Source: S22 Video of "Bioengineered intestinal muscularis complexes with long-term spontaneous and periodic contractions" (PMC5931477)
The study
The authors isolate cells from the smooth muscle layers of the small intestine of 3 to 7-day-old mice (a mixed population that can include smooth muscle cells, neurons, glia and interstitial cells of Cajal), grow them in a serum-free "muscularis medium", and test their composition and mechanical activity.

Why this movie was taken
Cultures are normally started in medium with 10% fetal bovine serum for 2 days before the switch to muscularis medium. Here the serum was replaced by 10% bovine serum albumin and this first step lasted 4 days, so the culture never contained serum during incubation. The cells are non-GFP, at day 28, with no stimulus or drug. One transmitted-light view (phase contrast, by the methods), grey, no fluorescent marker; 100x magnification, room temperature (22 to 25°C), played in real time. No clock or scale bar is printed. The paper describes cells in this medium as forming cell clusters joined by neurite-like connections; nothing is labelled in the frames.

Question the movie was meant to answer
Is there any movement in a culture started without serum, and if so, where and with what timing?

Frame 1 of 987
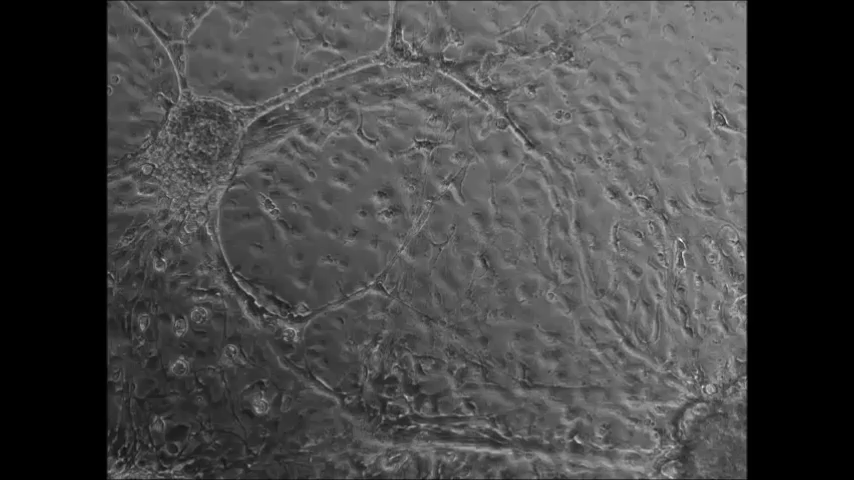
By day 28, intestinal muscle-layer cells that were never incubated with serum have survived and organised into a network. A dense, multilayered cluster sends thick cords to a branching node, a second large aggregate lies at the opposite corner, and flat, spread cells carpet the ground between them. The cords resemble the neurite-like connections the paper describes, probably bundled neurites with accompanying glia, while the parallel strands running toward the second aggregate could be aligned smooth muscle. Phase contrast alone cannot assign these identities.

In the intact gut, interstitial cells of Cajal generate slow waves that pass through gap junctions into smooth muscle, where calcium entry through L-type channels drives actomyosin shortening; enteric neurons adjust this rhythm. Serum usually pushes cultured smooth muscle toward a proliferative, less contractile state, but it also aids attachment and survival, so replacing it with albumin tests whether a contractile network can form without it.

The cords run smoothly curved or straight between anchor points, which suggests they bear tension, so shortening in one place could tug distant, passive parts. One frame cannot show whether anything contracts. The next frames must separate active sites from dragged ones and reveal any rhythm, probably slower here than at body temperature.

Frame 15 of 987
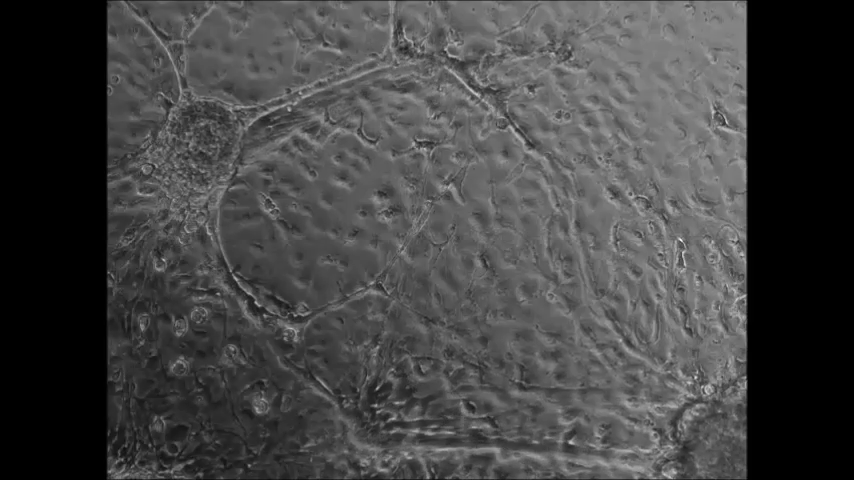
The culture moves without any stimulus: within these few real-time frames, two places gather inward and pull the network tighter. Near the second aggregate, the web of cells at the far end of the parallel bundle is drawn into a compact, fan-like convergence, and the strands there become straighter and more sharply defined. The branching node also begins to gather. It draws the arched cord toward itself, away from the dense cluster, so the arch flattens as the fine strands along its inner side stand out. So this cord was partly slack at first, not fully taut as I suggested, and it seems to be pulled from the node rather than shortening along its length.

The dense cluster and the carpet cells stay in place, which rules out stage drift; the margin of the second aggregate shifts only a little. Change is slight at first and plain by about halfway through, far too fast for migration and consistent with calcium-triggered actomyosin shortening, probably in smooth muscle. The two sites move over the same short window, which could mean coupling or chance. Return movement is needed to exclude relaxation from an already contracted state.

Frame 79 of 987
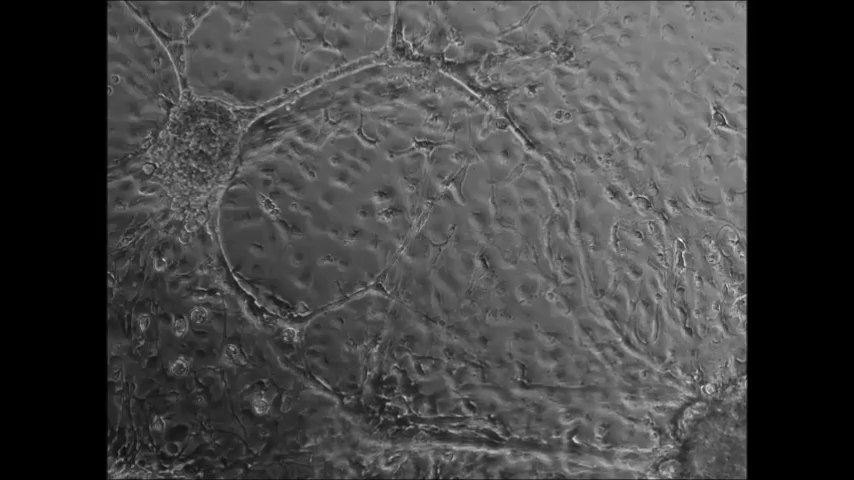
Both moving sites relax, so the culture has completed a spontaneous shortening and return. The pull first deepens for some 15 frames and is held briefly. The fan then loosens back into an irregular web, the cords on either side of the branching node bow again, and the fine strands inside the arch fade. The return is gradual and slower than the shortening. That asymmetry fits smooth muscle, where calcium must be pumped out and myosin light chains dephosphorylated before elastic recoil restores length. It also supports reading the earlier movement as contraction.

The two aggregates are not inert anchors. While the fan is tight, it drags the margin of the second aggregate toward itself. The dense cluster compacts slightly early in the interval, starting some 10 frames after the node and relaxing on its own. In the last ten or so frames both aggregates begin to draw inward: strands beside each slide toward it while the fan and node are slackening. The parallel strands' final slide toward the second aggregate is therefore probably partly an active pull, not only recoil.

The fan and node let go over the same window, which strengthens the case for coupling, electrical or mechanical, though one cycle cannot establish it or a rhythm.

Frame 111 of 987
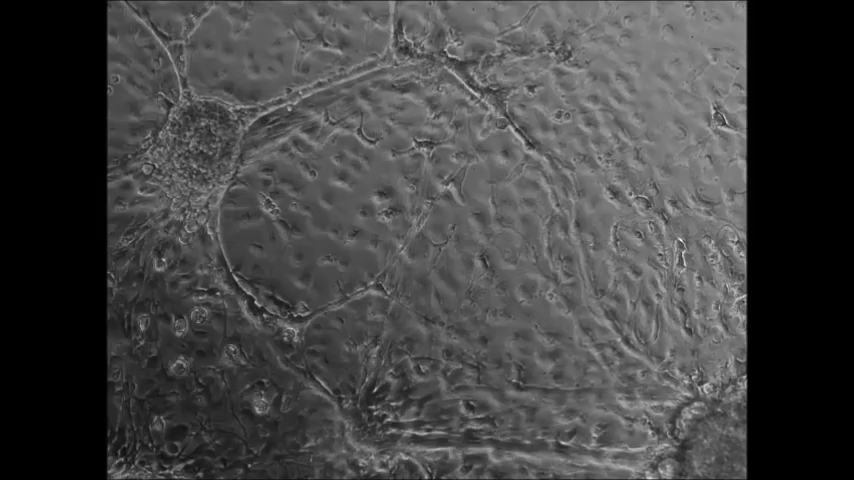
The fan and the branching node contract a second time, again without stimulus, so the first event was not isolated. Before they do, the dense cluster compacts and draws in the fine strands beside it, which pulls the arched cord its way and lets it bow more. The second aggregate also makes a small inward pull. Both relax near the end of the interval.

The web at the fan end starts to gather just past the middle and moves fastest near the end, drawing the parallel strands taut and away from the second aggregate. That direction places this pull at or beyond the fan end. The node starts within about four frames of it, gathering the cord and its continuation until both straighten. The fan may lead by that much, but the camera itself renews its image only about every four frames, so the order is not secure.

The two contractions begin roughly 90 to 100 frames apart, perhaps a few seconds at ordinary video rate. The same sites starting nearly together twice is compatible with coupling, possibly paced by interstitial cells of Cajal or by smooth muscle itself. However, the cluster and second aggregate contract while fan and node rest, so the culture does not beat as one unit.

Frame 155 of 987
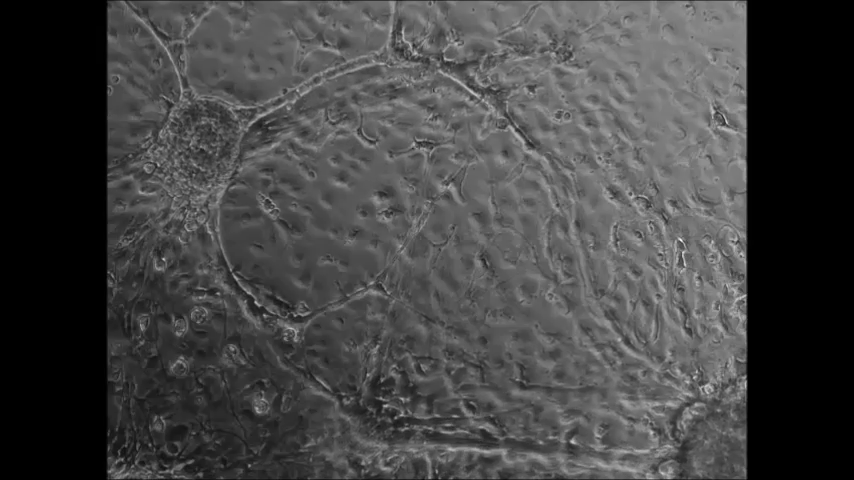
The second contraction runs its full course: a short plateau, then relaxation, much like the first. The fan and the branching node tighten further at the start and hold until about the middle of the interval. They then release together: the web loosens, and the arched cord bows on both sides of the node as its inner strands soften.

This repeated hold and gradual release suggests a stereotyped cycle, probably a sustained calcium rise that keeps myosin light chains phosphorylated, followed by calcium removal and dephosphorylation. A brief twitch or random tugging would fit less well.

The dense cluster starts compacting again just as the node lets go. It draws the inner strands toward itself, so part of the cord's bowing is probably this opposing pull. In the last ten frames the second aggregate also draws inward, and the parallel strands slide toward it. Each end of a cord or bundle thus seems able to contract, and the strands between them are pulled back and forth.

The flat cells between the fan and the node barely move, so simple mechanical dragging across the carpet is unlikely to link them, though tension through cords outside the view remains possible.

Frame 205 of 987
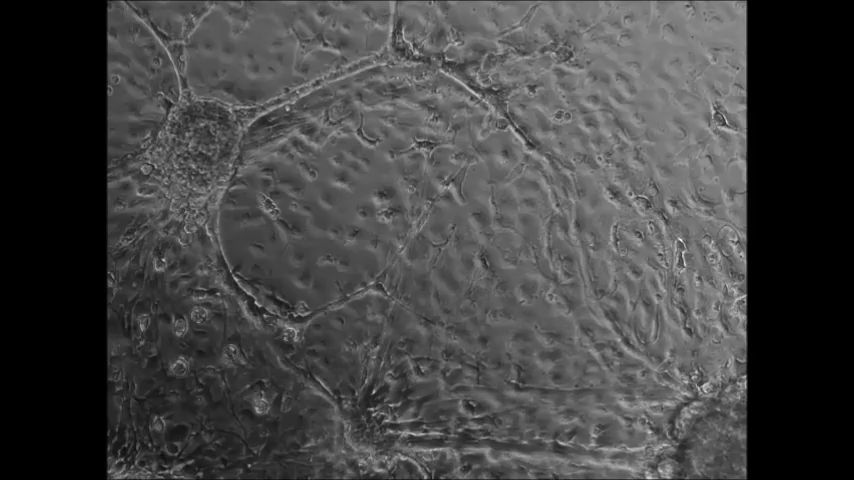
The second aggregate contracts while the fan is at rest, and then the fan contracts a third time. In the first half of the interval the aggregate's margin draws inward and pulls the parallel strands toward it, past where they lie at rest, so this is not mere recoil. The dense cluster relaxes over the same period. The fan end stays an irregular web through just over half the interval, then gathers within roughly 20 frames into a tight convergence and draws the bundle back away from the aggregate. The bundle is thus pulled in turn from its two ends. The arched cord is somewhat less bowed, as the cluster has slackened, but the branching node has not clearly begun to gather.

The fan's intervals between onsets are similar, roughly 95 and 85 frames. This favours a pacemaker with a recovery period over random firing. Interstitial cells of Cajal driving smooth muscle through gap junctions are a good candidate. In isolated mouse intestine, contractions at their slow-wave rate run near 37 per minute (PMC7817771), and cooling is expected to slow them. Smooth muscle's own calcium oscillations or neuronal bursts could also set the pace, and without blockers or markers the movie cannot choose between them.

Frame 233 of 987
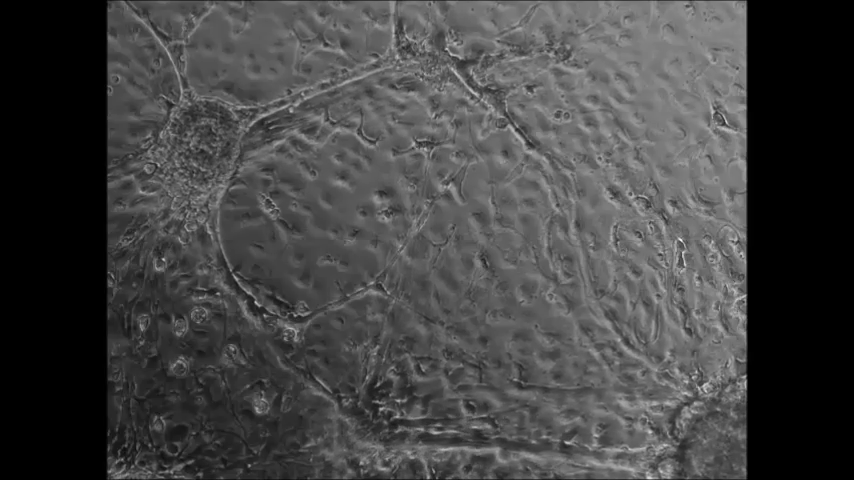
The branching node contracts as the fan end is about to let go, about 20 frames behind it, so the two sites are now clearly offset in both shortening and relaxation. The fan stays tightly gathered through roughly the first half of the interval, then spreads back toward its irregular web. Meanwhile the node gathers into a compact, granular patch. It draws in the arched cord from the dense cluster's side and the continuation from the other, until both run straight and the strands beneath the arch sharpen. Both sides remain tight at the end.

A node that keeps shortening while the fan slackens is hard to explain as passive pull from the fan, and suggests its own contractile cells, probably smooth muscle, activated after a delay. A wave crossing gap junctions from a pacemaker nearer the fan would give this order, but in the two previous cycles the node started almost with the fan, so the delay is not fixed and separate, loosely coupled pacemakers are at least as likely.

The dense cluster also compacts from early in the interval, and the second aggregate's margin begins to draw inward near its end. All four sites are therefore active here, each on its own schedule, while the flat cells between them barely move.

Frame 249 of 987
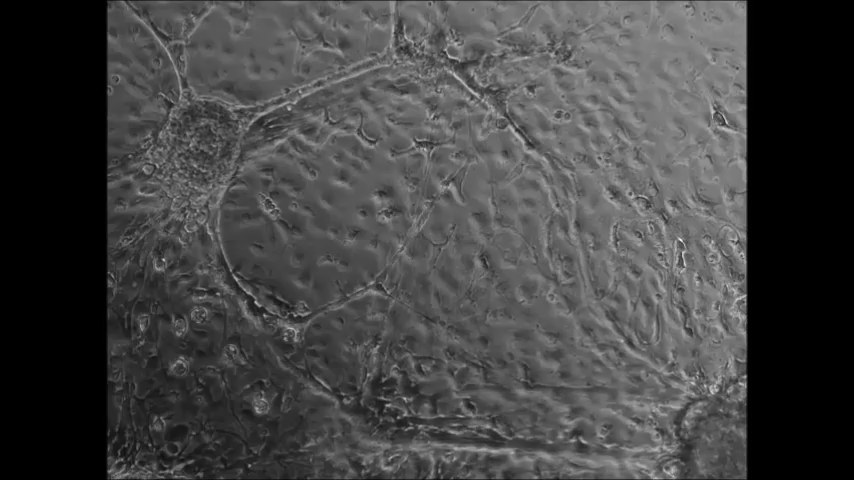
The second aggregate contracts while the fan end lets go, so the parallel strands are pulled back and not simply released. The fan's web spreads apart and completes most of its relaxation, and the strands slide toward the aggregate, beyond where they lie at rest, losing their straight course near the web. Recoil of stretched strands and matrix, as calcium is cleared and cross-bridges detach at the fan, probably starts the return. The overshoot, with the aggregate's margin drawing inward, shows that active shortening there adds to it.

The branching node holds for the first few frames and then begins to yield. It is roughly half relaxed by the end, although the arch and its continuation still look nearly straight. The fan and node therefore remain out of step through this cycle, and tension held at the node after the fan has begun to slacken again points to contractile cells at the node itself.

The dense cluster relaxes too. The flat cells just above the web shift only slightly, so the strain stays largely within the web and strands.

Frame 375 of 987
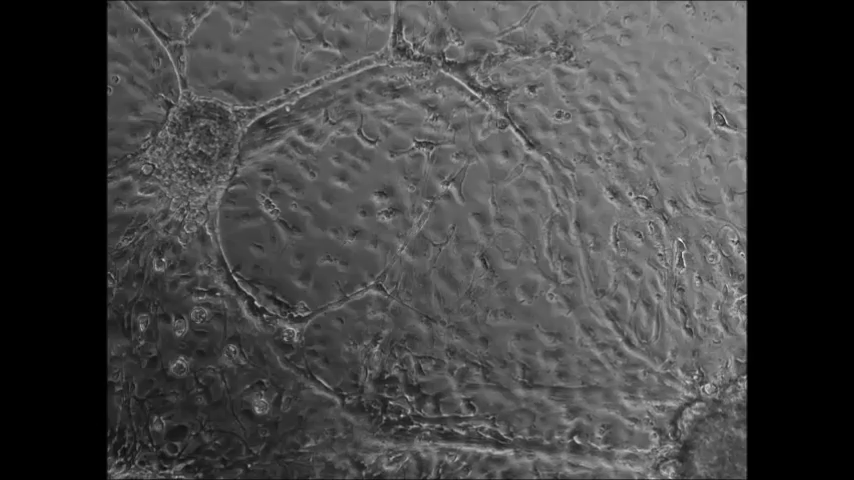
The branching node completes another contraction cycle while the fan end stays silent. The node finishes relaxing early, and the arch and its continuation bow. From a little before the middle it gathers again, compacting into a granular patch and straightening the cords within about 20 frames, holds briefly, then releases so that both sides bow by the end. This is its fourth shortening, about 100 frames after the third, so it keeps nearly the same period.

The fan web never gathers here. An event as large as its earlier contractions would be plain, so the fan has skipped its expected turn around the node's beat. The node therefore does not need the fan.

The two aggregates keep working. The dense cluster compacts before the node does, drawing the cord and inner strands toward it, and begins again near the end. The second aggregate finishes one inward pull early and makes another around two thirds of the way through, drawing the slack strands and, slightly, the web toward it. Pulling with the fan at rest shows that the aggregate generates its own force. Separate pacemakers at these sites, interstitial cells of Cajal or smooth muscle's own calcium cycling, now fit better than one wave spreading through the field.

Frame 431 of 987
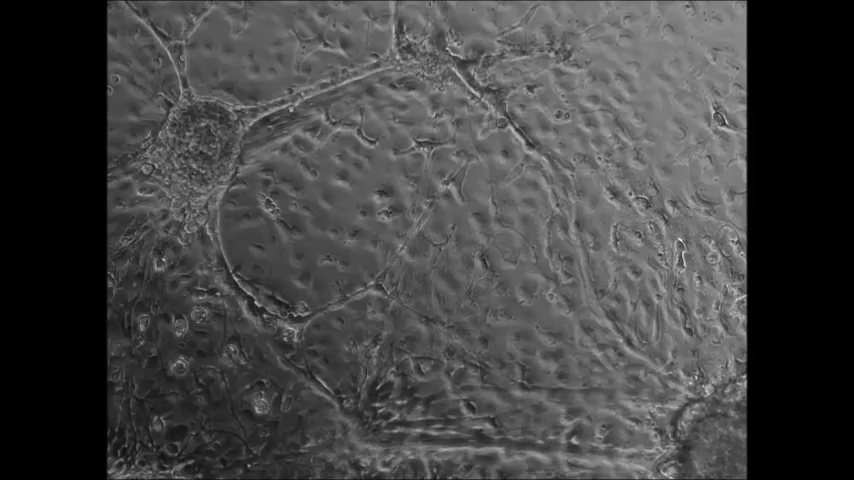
The branching node and then the fan contract, so this time the node leads. The dense cluster compacts first, drawing the inner strands toward it while the cord bows strongly. As the cluster lets go, from about the middle of the interval, the node gathers into a granular patch, straightening the cord and its continuation and sharpening the strands inside the arch. The fan end is still a loose web when this is well under way. The second aggregate pulls the strands toward itself shortly after the node starts; only then, in the last ten frames, does the fan gather and draw them taut the other way.

This reversal weakens my earlier idea of a wave always spreading from a pacemaker near the fan. Oscillators with different periods, loosely coupled or independent, fit better, though a shifting pacemaker in one network is possible. The node again fires about 100 frames after its last onset, so its timing looks the steadier. The fan's clear contraction shows that it remains excitable after the cycle it skipped. Each site probably contains its own contractile smooth muscle, paced by nearby interstitial cells of Cajal or by the muscle's own calcium cycling.

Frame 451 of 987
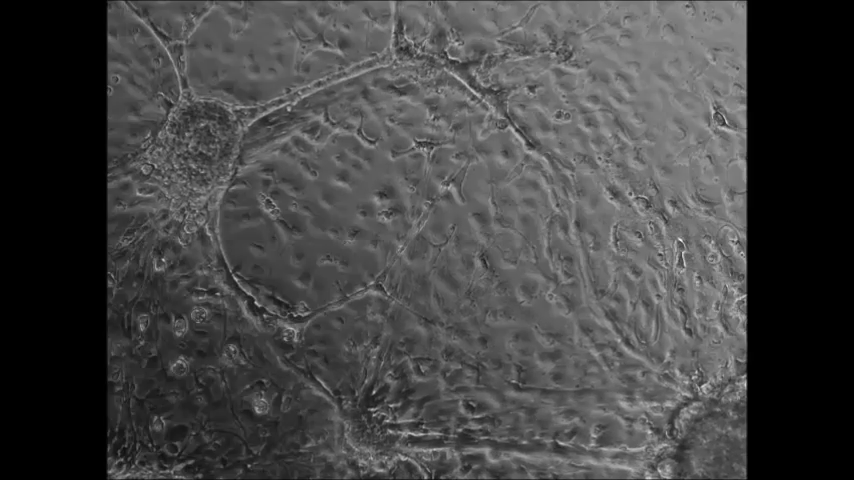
The branching node begins to relax, ending its fifth shortening. The arch and its continuation stay nearly straight through roughly the first half, then bow late in the interval, and the node starts to lose its compact, granular look. The dense cluster is in its quiet phase and holds still, so this is release at the node, probably as calcium is cleared and cross-bridges detach.

The fan end does the opposite: it completes its contraction. The web gathers further through roughly the first two thirds and then holds, its cells crowding into a dense, granular convergence while the strands slide farther from the second aggregate. That aggregate is relaxing from its own pull, and its margin is dragged toward the fan. The granular texture at both fan and node appears when they are shortest, so it probably reflects cells crumpling together rather than a site coming apart.

The fan is thus at full force as the node lets go, as expected from its later start. Nearby flat cells hardly move, so force remains confined to the strands. The shortened state is held at the fan for a time similar to the node's, as expected if both use the same kind of smooth muscle.

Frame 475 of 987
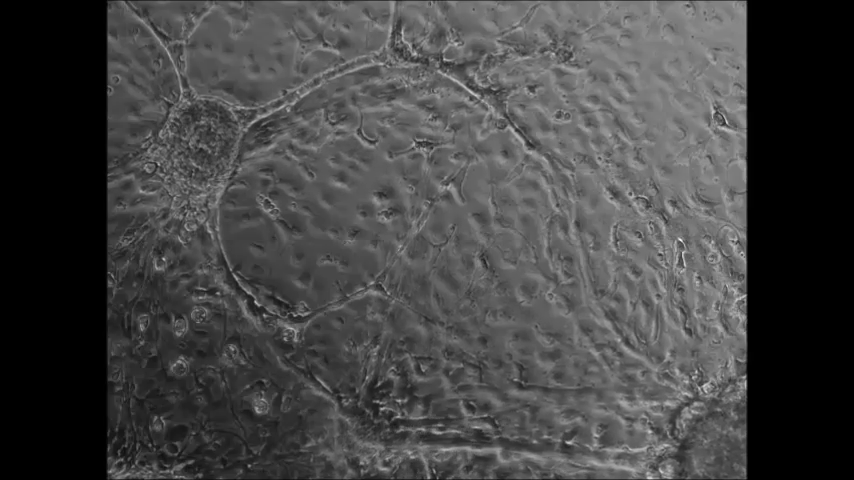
The fan end now lets go, while the dense cluster starts its strongest compaction so far. The fan's dark, dense convergence opens into a looser web, gradually and mostly in the second half, and the parallel strands slide back toward the second aggregate, helped near the end as that aggregate begins to draw inward. This is probably calcium clearance and cross-bridge detachment at the fan, with stretched strands recoiling.

The branching node completes most of its relaxation and the arched cord keeps bowing. The bowing is not only release: the cluster compacts from the start of the interval and reels in the strands inside the arch, so the slackening cord is drawn toward it. Node and cluster are thus working nearly in opposite phase across the same cord, one letting go as the other pulls.

The fan and node unload in overlapping windows although the node shortened first. Near-synchrony after the earlier offset could reflect weak coupling, or independent rhythms drifting past each other. The flat cells above the web scarcely move, so each site still works mainly on the strands attached to it.

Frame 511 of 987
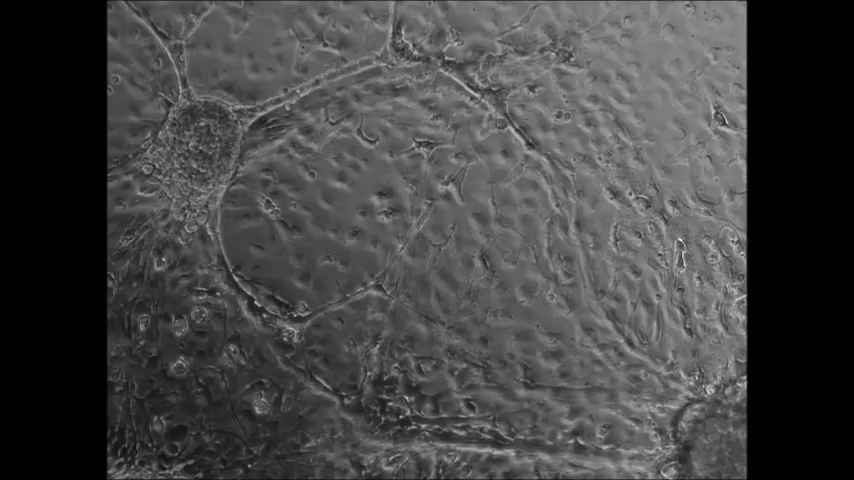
The branching node starts its sixth shortening while the fan end is at rest, so the node leads for a second cycle running. Before that, both aggregates are active. The dense cluster holds its strong compaction into the middle of the interval, keeping the inner strands gathered against its edge and the arch bowed, then relaxes. The second aggregate draws inward and pulls the parallel strands past where they lie at rest, holding them there almost to the end. The fan finishes unloading in roughly the first half, its web opening further as its strands turn wavy.

In about the last ten frames the node gathers: the arch flattens, and the fine strands beneath it sharpen. This onset again comes about 100 frames after the node's last, so its rhythm holds. Shortening with the fan slack rules out a pull from the fan, and supports contractile cells at the node with their own pacing, probably smooth muscle driven by local interstitial cells of Cajal or by its own calcium cycling. Two leads in a row could reflect a stable new order between coupled oscillators or slow drift between independent ones; whether the fan follows soon, as last time, will help distinguish these.

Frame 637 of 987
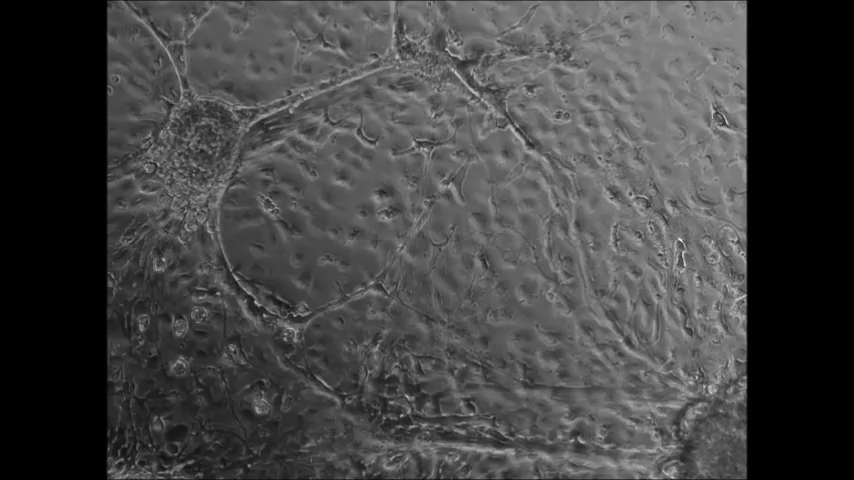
The branching node completes its sixth shortening, rests and begins a seventh, while the fan end shows no gathering until the last few frames at most. The node is compact and granular, with the cords straight, through roughly the first third. The arch bows again by about halfway; the node then tightens within some 20 frames late in the interval and stays short to the end. This onset again comes about 100 frames after the last.

The dense cluster compacts twice, once as the node relaxes and again near the end, and the second aggregate also pulls twice at nearly the same times. With the fan slack, each aggregate pull tugs the wavy strands and even the edge of the web toward it. So three sites keep beating, and only the fan pauses. The aggregates' cycles, roughly 75 frames here, are shorter than the node's, so the three are not following one clock.

The fan did not follow the node as it did last cycle. It may be skipping cycles because excitation fails to reach it, or because its own pacemaker has slowed. The node needs no fan activity; local interstitial cells of Cajal or muscle calcium cycling probably pace it.

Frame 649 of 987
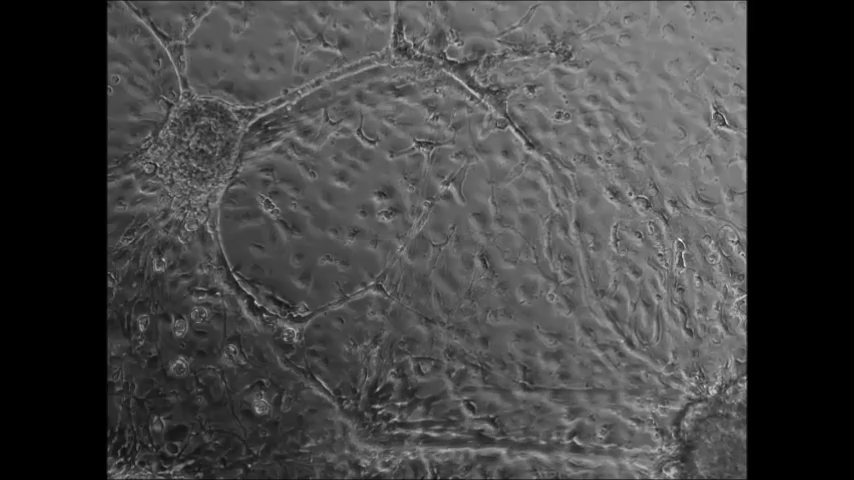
All four sites are active within a few frames of one another. The fan end contracts as the branching node prepares to let go, so these two are nearly in opposite phase. The web starts gathering within the first few frames and draws its strands tight, and it is still gaining at the end. The second aggregate is pulling at the same time, so the strands beside it hold toward it while those beside the web move the other way; the bundle between them is stretched from both ends. The arch stays straight through most of this, then bows in the last few frames as the node loosens and the dense cluster, itself compacted, pulls on the inner strands. Nearby flat cells scarcely move.

The fan's last two contractions lie roughly 210 frames apart, about two node periods, with none between, and this one starts a few tens of frames behind the node. This could be 2:1 block, in which fan cells probably recover too slowly, or couple too weakly, to follow every node beat. A separate, slower fan pacemaker would look similar, and the aggregates' different pace shows that separate rhythms exist in this culture.

